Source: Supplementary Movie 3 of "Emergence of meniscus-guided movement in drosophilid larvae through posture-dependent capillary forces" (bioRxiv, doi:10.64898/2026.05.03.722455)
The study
The authors place larvae of several drosophilid species (Scaptodrosophila, Drosophila and Chymomyza) on water and compare how they behave at the air-water interface near a solid object. They also study body posture, surface-tension forces and the extensible posterior end (tail).

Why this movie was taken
It shows Drosophila melanogaster (Canton-S strain, third-instar larva) in the static-water landing assay. A Zelkova serrata branch, 2 cm in diameter, is half-submerged in tap water in a 5 cm glass chamber, so the water curves upward where it meets the branch. Each larva is rinsed, dried and set on the surface with a paintbrush about 1.5 cm from the branch. The view appears to be dorsal (from above), in ordinary light through a stereomicroscope, with no fluorescent marker. There is one panel: the pale body is the larva, and the brown object at upper left is presumably the branch. The assay was recorded for 5 min; the frame interval and playback speed of this clip are not stated, and no clock or scale bar is visible.

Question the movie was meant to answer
How does a D. melanogaster larva behave on still water near an object, and how, if at all, does its position relative to that object change?

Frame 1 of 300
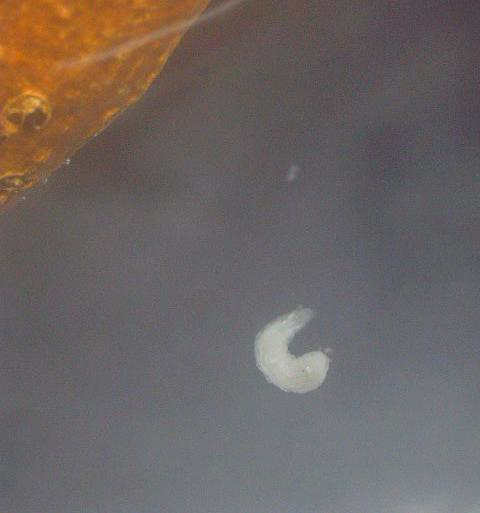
A third-instar Drosophila melanogaster larva rests at the air-water interface, its body bent into a tight C, with roughly one and a half body lengths of open water between it and the presumed branch. The larva is a soft, legless, fluid-filled tube. Segmental muscles pull on the cuticle against internal pressure, and motor circuits in the ventral nerve cord normally coordinate them into peristaltic crawling and sideways bends. On land, denticles and mouth hooks provide grip; water offers almost none, so crawling movements may yield little thrust. In fly larvae generally, water-repellent posterior spiracles can hold the tail at the surface, keeping the tracheae open to air.

Surface tension may also move the animal. Water climbs a wettable branch, and a body that deforms the surface can be drawn toward or away from that slope, depending on how it bends the interface. This pull fades within a few millimetres, so the assay asks whether posture, active movement or drift brings the larva close enough to land.

The bend suggests one-sided muscle contraction, perhaps after handling. The tapered, more translucent end is probably the head. At the blunter end, the small projections outside the outline are probably clinging specks; a small brownish mark on the upper face, set back from the tip, is a better candidate for the posterior spiracles. One frame cannot show whether the larva is moving.

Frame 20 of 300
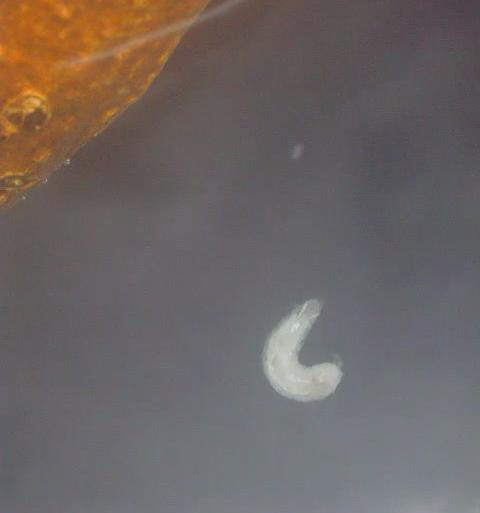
The larva is actively changing posture, but this brings it no closer to the branch. Its tapered end first flexes further inward, then swings out and lengthens, opening the tight C into a looser hook while the blunt end stays curled. This reversal suggests that muscles on the inner side of the bend contract and then relax. Pressure in the body fluid, perhaps with contraction on the outer side, would then straighten and extend the front or rear segments.

No clear peristaltic wave travels along the body. The larva shifts only slightly, by about a twentieth of its body length, away from the branch, while a speck about a body length away drifts in a different direction and comes a little closer to it. Recoil from the bend or weak local flow could explain the larva's shift, and no capillary pull toward the branch is evident at this distance.

The bright lines in the tapered end are probably air-filled tracheae, which run the length of the body and so do not tell head from tail. A small brownish mark with a bright line leading to it stays on the face of the blunt end, as posterior spiracles fed by a tracheal trunk would. No dark mouth hooks are resolved in the tapered end yet, but it remains the likelier head.

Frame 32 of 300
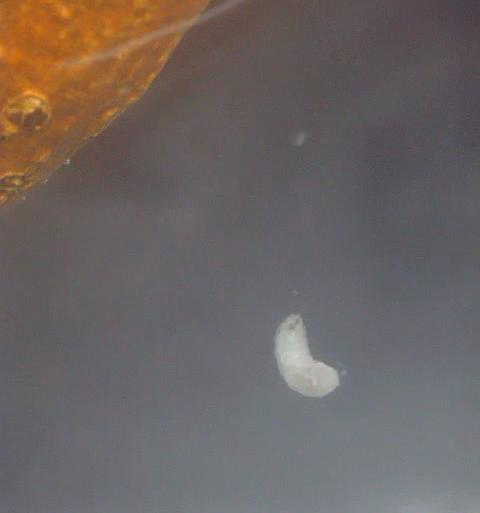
The larva goes from slow lateral flexing to a quick shortening, still without approaching the branch. Its tapered end first reaches out slightly and curls inward again as the blunt end straightens. The tapered end then draws back, and the long C becomes a short, stout, kinked body with a crease near the middle. Longitudinal muscles acting on both sides of several segments would shorten the body this way. But its visible outline also shrinks and the bright lines along it fade, so the larva has probably also rolled or tipped partly below the surface, foreshortening it from above.

Dark marks now show inside the tapered tip, consistent with mouth hooks and the feeding skeleton, so this is more likely the head. The supposed spiracle projection now looks separate from the blunt end and may be debris. The blunt end barely shifts, so these contractions reshape the body without producing net travel, and no capillary attraction is evident.

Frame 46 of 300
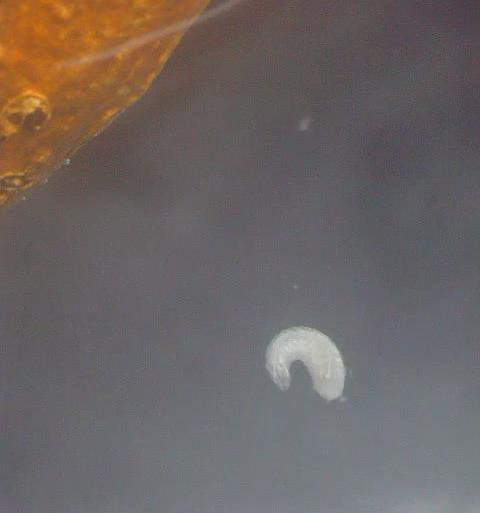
The larva reverses its bend, sweeping its head end beneath the body and out on the opposite side. The tapered tip with the mouthpart-like marks tucks out of view, leaving a rounded front. It then reappears as a faint edge past that front and quickly uncurls into a hook, while the mid-body crease flattens. Hiding behind the body before emerging suggests a downward flexion, probably ventral, with some rolling, rather than a flat sideways swing. Body-wall muscles on what is now the inner side presumably shorten as the opposite side is stretched. The regained length and the return of the bright, possibly tracheal lines support the earlier view that the stout shape was partly foreshortening.

The blunt end only swivels, with specks still beside it, so it may be acting as a pivot, perhaps held at the surface by its spiracles. The larva gets no closer to the branch. The sweep seems to push water without useful thrust, and floating specks drift only slightly.

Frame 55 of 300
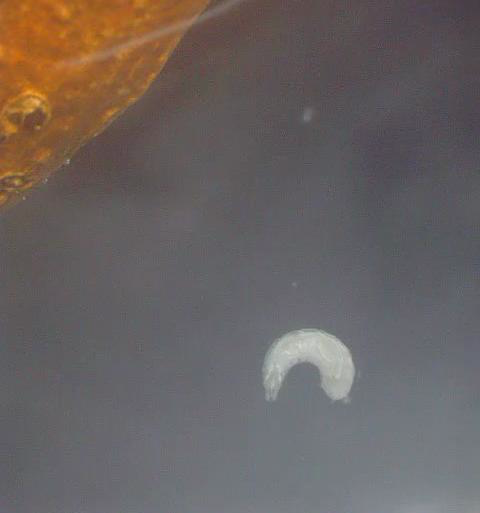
The larva partly relaxes its bend, opening the hook into a wider, nearly symmetrical arch without approaching the branch. The tapered end extends quickly at first, then the posture changes little while the two ends edge apart. Muscles on the inner side are probably relaxing, letting internal pressure and the elastic cuticle lengthen that side. Weak contraction on the outer side could contribute. No peristaltic wave is visible, and the blunt end also shifts slightly outward, carrying its specks, so it is not a fixed pivot.

The tapered tip now looks forked, with two bright lines running into it. These are probably the paired tracheal trunks, which in third-instar larvae also reach the front of the body, so the fork does not contradict the dark mouthpart-like marks already seen at this end. In the blunt half, bright lines run back to a brownish mark set in from the tip, as trunks leading to the posterior spiracles would.

Opening the arch spreads the ends without producing net travel toward the branch. Nearby specks drift slightly while the larva does not follow them, so there is still no sign of capillary attraction.

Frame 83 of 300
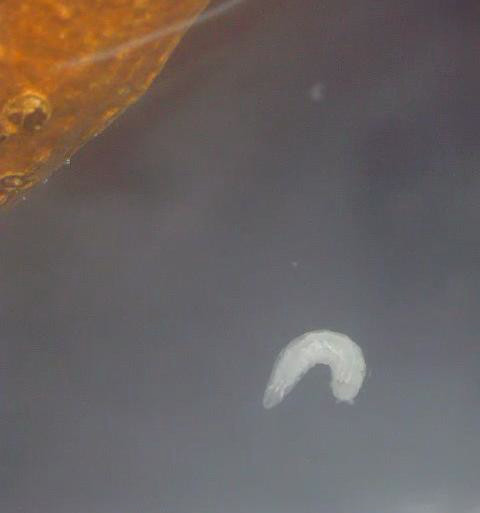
The larva briefly tightens its arch, then swings its tapered end outward and lengthens it, so the arch becomes a lopsided hook. Because the blunt half stays curled throughout, the motor circuits are probably relaxing inner-side muscles in only the tapered half, with outer-side muscles and fluid pressure helping to straighten those segments. This looks like local bending, as in the head sweeps of crawling larvae, rather than peristalsis.

The forked look of the tapered tip does not last: the tip rounds off, then narrows again, as a retractable head would. Meanwhile a pair of small brownish spots comes into view on the blunt half, set in from its tip, with bright lines leading to them. A pair at the ends of air-filled trunks is what posterior spiracles would look like, so the blunt end is very probably the tail. The small projections at its very tip are separate from this pair and are probably stuck debris or minor tail structures.

The body shifts slightly away from the branch, perhaps from recoil or weak flow, while floating specks drift a different way. Bending still gives no progress toward landing, and no capillary pull is evident.

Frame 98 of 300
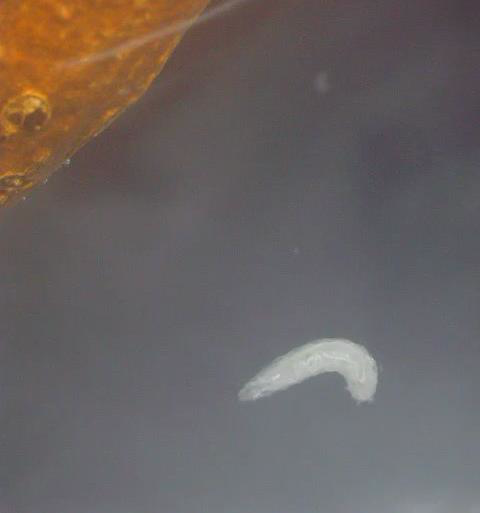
The larva straightens its tapered half further, turning the lopsided hook into a long, shallow curve, but gets no closer to the branch. Extension is slow at first and speeds up late, while the blunt third stays sharply bent. This fits inner-side muscles relaxing along the tapered half but staying contracted near the blunt end, with fluid pressure and perhaps outer-side muscles extending the released segments.

The tapered tip alternates between narrow and rounded more than once as it reaches out. Repeated retraction and extension of the head, as in feeding or probing, would explain this, although tilting at the surface could contribute. The brownish spiracle-like marks stay on the blunt end, at the ends of the bright tracheal lines, so it is the head half that reaches and the tail half that stays curled.

As the tapered tip moves outward, the blunt end shifts the opposite way, so the body's middle hardly travels. That is expected when muscles reshape a body with little to push against. Floating specks drift without the larva following, so neither bending nor capillary pull yet moves it toward landing.

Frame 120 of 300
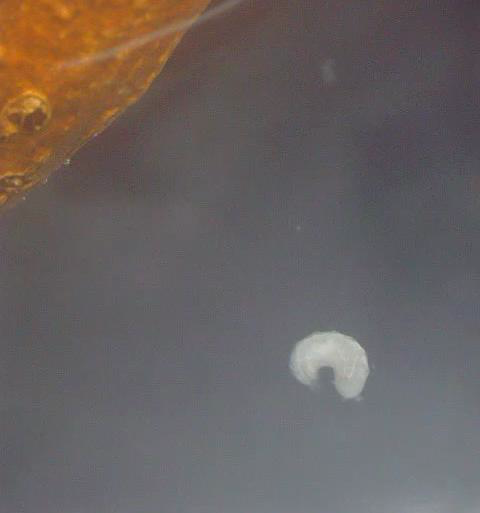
The larva ends its long reach by curling back into a tight C, and it still makes no headway toward the branch. At first the tapered half swings slowly outward and straightens. Its tip then becomes blunter, the half shortens, and it coils rapidly inward late in the interval. Shortening before the coil suggests that longitudinal muscles first contract on both sides of these segments, then more strongly on the inner side, overcoming the fluid pressure that had kept them extended.

The tapered half loses its bright lines as it shortens, and the tip becomes a faint edge inside the curl. This end probably flexes downward into the water, much like the earlier sweep beneath the body, so foreshortening may exaggerate the contraction. The lines near the blunt end persist, suggesting that end stays closer to the surface.

The blunt end scarcely moves while the tapered end is drawn back to it. Nearby specks drift farther than this end does, so neither the stroke nor capillary pull yields a visible approach.

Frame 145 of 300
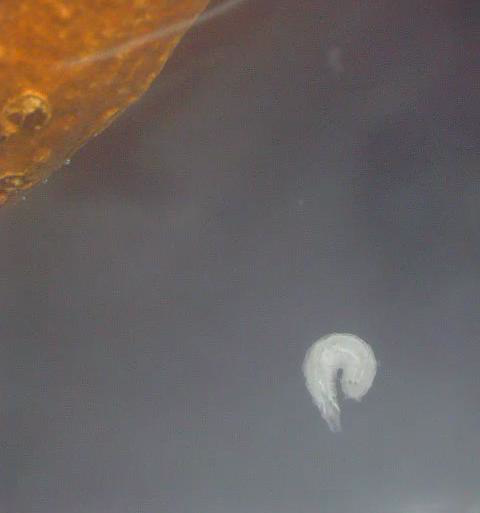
The larva completes its inward curl, then re-extends the tapered half, again without approaching the branch. The tapered tip first sweeps across to the blunt end, nearly closing the body into a ring. It then swings out quickly, pauses, and lengthens slowly into a narrow, translucent point. Fast unbending followed by slow elongation fits inner-side muscles letting go first, with body-fluid pressure, probably helped by circumferential squeezing, then pushing the end segments out. The blunt half stays strongly curled, so control again appears regional.

The bright lines return in the tapered half, converging toward its tip as expected of tracheal trunks. In the blunt half, two parallel bright lines end in a clear pair of brownish spots that keep their place as the head moves. These are almost certainly the posterior spiracles, brownish in third instars, at the ends of the two air-filled trunks. Their position on the face turned toward us suggests that the tail's breathing openings face the air.

The blunt tip barely moves while the arch shifts slightly away from the branch, and specks drift farther in another direction. This full coil-and-extend cycle yields no useful thrust.

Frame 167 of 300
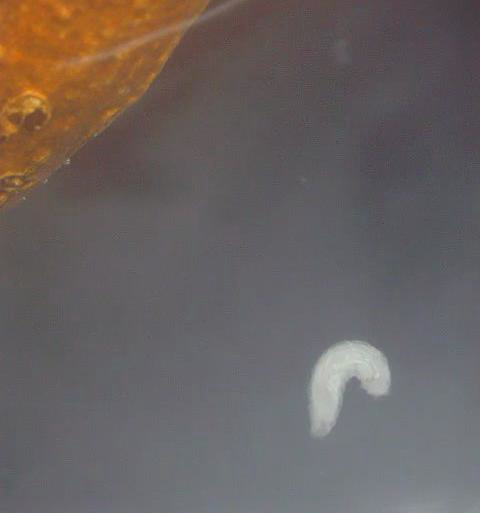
The larva pulls in its tapered tip, slowly re-extends it, then draws it in again and opens its coil into a wider hook, ending no closer to the branch. The narrow tip first becomes a rounded, translucent bulb while the bend barely changes, then lengthens to a point once more. Longitudinal muscles on both sides probably draw the end segments in, and body-fluid pressure then pushes them out. The second retraction leaves the front half thick and blunt just as the body unbends. That late unbending is faster and spreads both ends apart, suggesting that inner-side muscles relax near the middle of the body too, although the blunt end stays hooked.

Repeated retraction into a clear bulb is what a larval head does. The paired brownish spiracles stay at the ends of the bright tracheal lines in the blunt half until it turns late in the interval, so head and tail are consistent with the marks seen before.

The arch shifts away from the branch as it opens, by less than a tenth of a body length, while a floating speck drifts in another direction. Recoil or weak flow could explain this, and capillary attraction is still not evident.

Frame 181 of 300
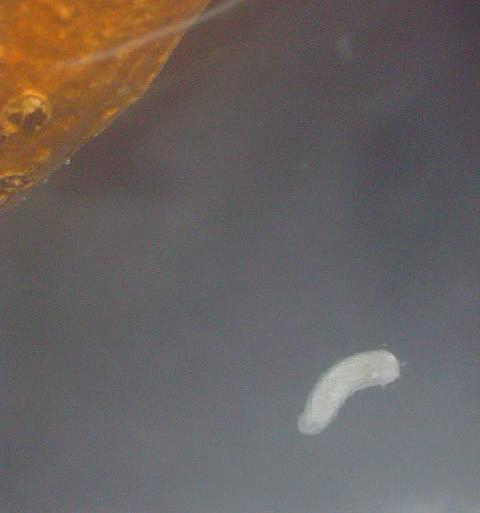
The larva releases the long-held curl in its blunt half, unfolding from a hook into a shallow arc, but comes no closer to the branch. The tapered tip first rounds off, then flicks quickly outward against the body's bend, giving a brief S shape before swinging back and shortening. The blunt half opens more gradually. Opposite bends at the same time suggest that different segments contract on opposite sides, so the motor circuits are not simply relaxing the whole body. The later unfolding fits inner-side muscles letting go there, with fluid pressure and elastic cuticle straightening the segments.

During the flick, thin dark marks show inside the translucent tip, as expected of the feeding skeleton, and the tip ends as a clear, rounded bulb: this is the head. As the tail half unfolds it also turns, and brownish and bright marks reappear on its inner edge, where the spiracles and the ends of the tracheal trunks would come into view. The small specks around the blunt tip are separate from these.

The two ends spread while the middle hardly travels, and a floating speck drifts independently. Reshaping still yields no visible thrust or capillary approach.

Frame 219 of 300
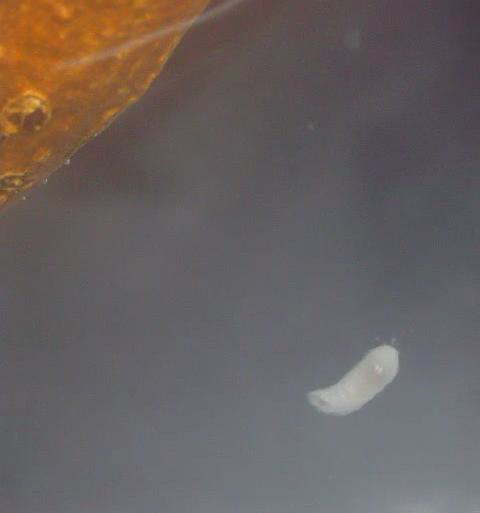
The larva reverses its bend and makes repeated strokes with its head, but still does not approach the branch. The head first makes a small flick and points back, then whips toward the branch side as the body straightens. It extends into a slender point, curls the same way again, and finally shortens, leaving a stout body. Muscles on the branch-facing side probably contract in the front segments, alternating with relaxation and fluid-driven extension, while the rear segments stay comparatively stiff. Dark marks show in the translucent tip when it extends and again after it shortens, as mouthparts would.

The bright paired marks near the blunt end move from its edge onto the face toward us, with brownish colour around them, so the body has probably rolled until the posterior spiracles and the air-filled ends of the tracheal trunks face upward. That is how a larva breathing through its tail at the surface would lie, though the openings themselves are not resolved. The specks near the tail now stand clear of the cuticle, so most are probably debris held close to it.

The blunt end hardly shifts, while a distant speck drifts farther, so these strokes still act like probing without grip.

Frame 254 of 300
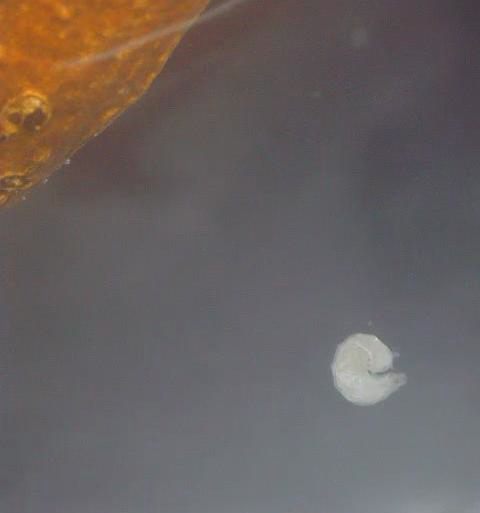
The larva reverses its bend again, tucking its head beneath itself and curling it round to the side away from the branch, still without making progress toward landing. The tuck is quick: the body foreshortens to a short, rounded stub as the head disappears. The head then shoots out on the other side, is drawn back at once so that the body closes almost into a ball, and only then lengthens slowly into a narrow point while the tail half curls round to meet it. This repeats the earlier under-body sweep, so it is probably a recurring ventral flexion with some rolling. Inner-side muscles would drive the fast curl, and body-fluid pressure would push the end segments back out.

During the tuck the bright paired marks stay uppermost on the tail, so the head probably bends down into the water while the spiracles remain at the surface. They then give way to a continuous bright line along the tail half, as an air-filled tracheal trunk would appear after a roll. Dark mouthpart marks return in the emerging tip.

One speck turns with the blunt tip while another separates from it, so at least some of this material is only loosely held. The blunt end stays nearly in place as the rest gathers beside it, and a distant speck drifts independently, with no evident capillary approach.

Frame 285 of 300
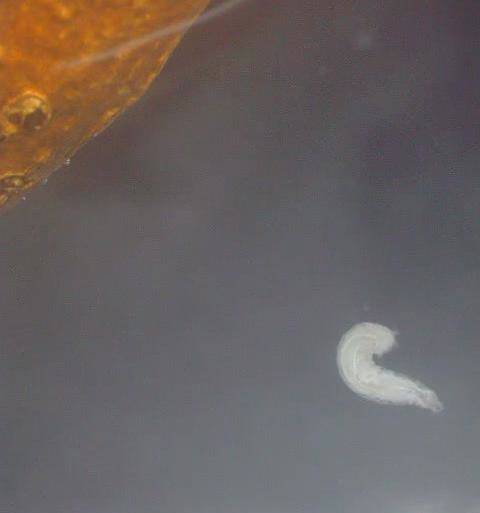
The larva reopens its C into a long hook, pushing the tapered end outward on the side away from the branch. The extension comes in steps: the tip lengthens slowly, draws back into a blunter shape, reaches out as a narrow point again, and finally swings outward while the nearby segments straighten quickly. The pull-back probably reflects longitudinal muscles briefly shortening the end segments before body-fluid pressure re-extends them; the final swing fits inner-side muscles letting go farther back toward mid-body. The blunt half stays curled, so control still looks regional.

The bright line now follows the bend more continuously, as an air-filled tracheal trunk would. The spiracles are no longer clearly in view on the tail; the small projections that stay on its tip as it moves are stuck debris or minor tail structures rather than the breathing openings.

As the tip reaches away, the blunt half shifts slightly the opposite way. Recoil could explain this, but nearby specks move similarly, so weak flow may contribute. The body as a whole gains no ground toward the branch, and capillary attraction remains unsupported.

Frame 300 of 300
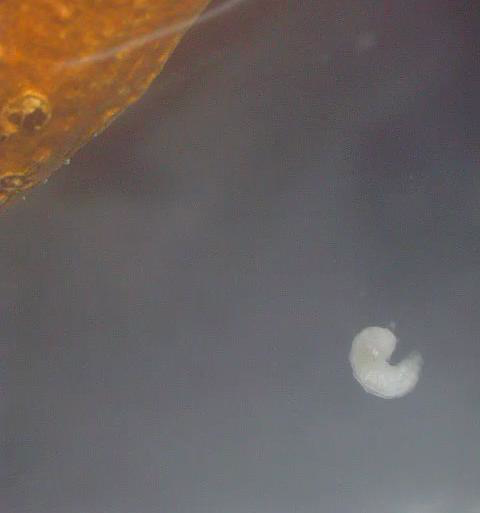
The larva opens its blunt half, then snaps back into a tight C, ending the clip without landing or approaching the branch. The blunt half unbends gradually while the tapered tip rounds off, leaving the body in a shallow arc. The tapered end then shortens and coils inward much faster than the body opened. Slow opening fits inner-side muscles letting go, with fluid pressure and elastic cuticle straightening the segments; the fast coil fits strong contraction on the inner side. The tip becomes faint as it curls, probably from dipping below the surface, though blur from its speed could contribute.

A bright spot replaces the long tracheal line near the blunt end, so the body has probably rolled again, turning the spiracles and trunk ends back toward the air.

Across the clip, this larva repeatedly bends and extends without travelling toward the branch, and it ends about two body lengths from it instead of one and a half. Its muscles are clearly active, so the lack of progress probably reflects poor thrust on water and, perhaps, the lack of any steady posture that would bend the surface in a way the branch's meniscus could pull on.

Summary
A fly larva moves by contracting segmental body-wall muscles against pressurized body fluid. One-sided contraction bends it, and relaxation with fluid pressure extends it. On land, denticles and mouth hooks turn this into crawling, but water gives little grip. The tapered end is the head, with dark mouthpart marks (frames 30–34, 240). The blunt end is the tail, where bright tracheal lines end in a brownish pair of posterior spiracles (clearest in frames 121–164).

The larva starts in a tight C (frame 1), sweeps its head beneath its body (about frame 40) and opens into an arch (frame 55). It extends and recoils (frames 98–120), nearly closes into a ring (about frame 124), and opens again by frame 181. It then reverses its bend and shortens (frame 219), tucks under again (about frame 223), and ends in a C facing the other way (frame 300). Bending is often regional, and no clear peristaltic wave appears.

Small shifts add up: the larva moves sideways by more than the width of its curled body, ending farther from the branch. A distant speck shares much of this sideways drift, so flow probably contributes. But the specks also travel along or toward the branch, which the larva does not, so uniform flow alone does not explain its path.

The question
This larva stays at the surface, bending, sweeping and extending repeatedly, but neither approaches nor lands on the branch. Its centre ends about a fifth farther away, and its gap grows from roughly one and a half to two body lengths, mostly before about frame 180. Repeated strokes (frames 98–145 and 181–254) bring no approach, and no capillary attraction is evident.

The movie answers clearly for this larva over this clip, but only partly for the species: it shows one animal, without a clock, and perhaps only part of the 5-min assay. Distance alone is an unlikely reason for failure. In the authors' Movie 1, a Scaptodrosophila dorsocentralis larva starts about three body lengths from the branch, holds a steady bend with its head toward it, and slides in ever faster until it lands. Some small surface animals climb a meniscus by fixing a posture that distorts the interface [PMC8004620]. The melanogaster larva holds no such posture for long, but this movie does not measure the surface shape, so the cause is an inference.

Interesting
The head twice tucks beneath the body and emerges on the other side (about frames 36–43 and 220–227). Both times the tail marks stay uppermost, so this looks like ventral flexion below a tail held at the surface. Upside-down larvae normally right themselves [PMC6710004], but a larva whose spiracles already face up may not need to; a search for grip is another guess. I am moderately sure of the tuck but unsure of its purpose. Side-view filming and comparison with larvae on agar would test this.

One half often stays curled while the other extends (frames 83–167), suggesting separate control of front and rear segments. I am fairly sure of the posture, less so of its neural cause. Muscle calcium imaging, or silencing segmental motor neurons, could test it.

A speck near the larva halves its distance to the branch (frames 44–299) while the larva moves away. Flow, asymmetric strokes or a different capillary response could separate them, and it is not certain that the speck is at the surface. I am confident of the paths but not their cause. Tracking live, anaesthetized and dead larvae with surface tracers, with and without a branch, would separate these.

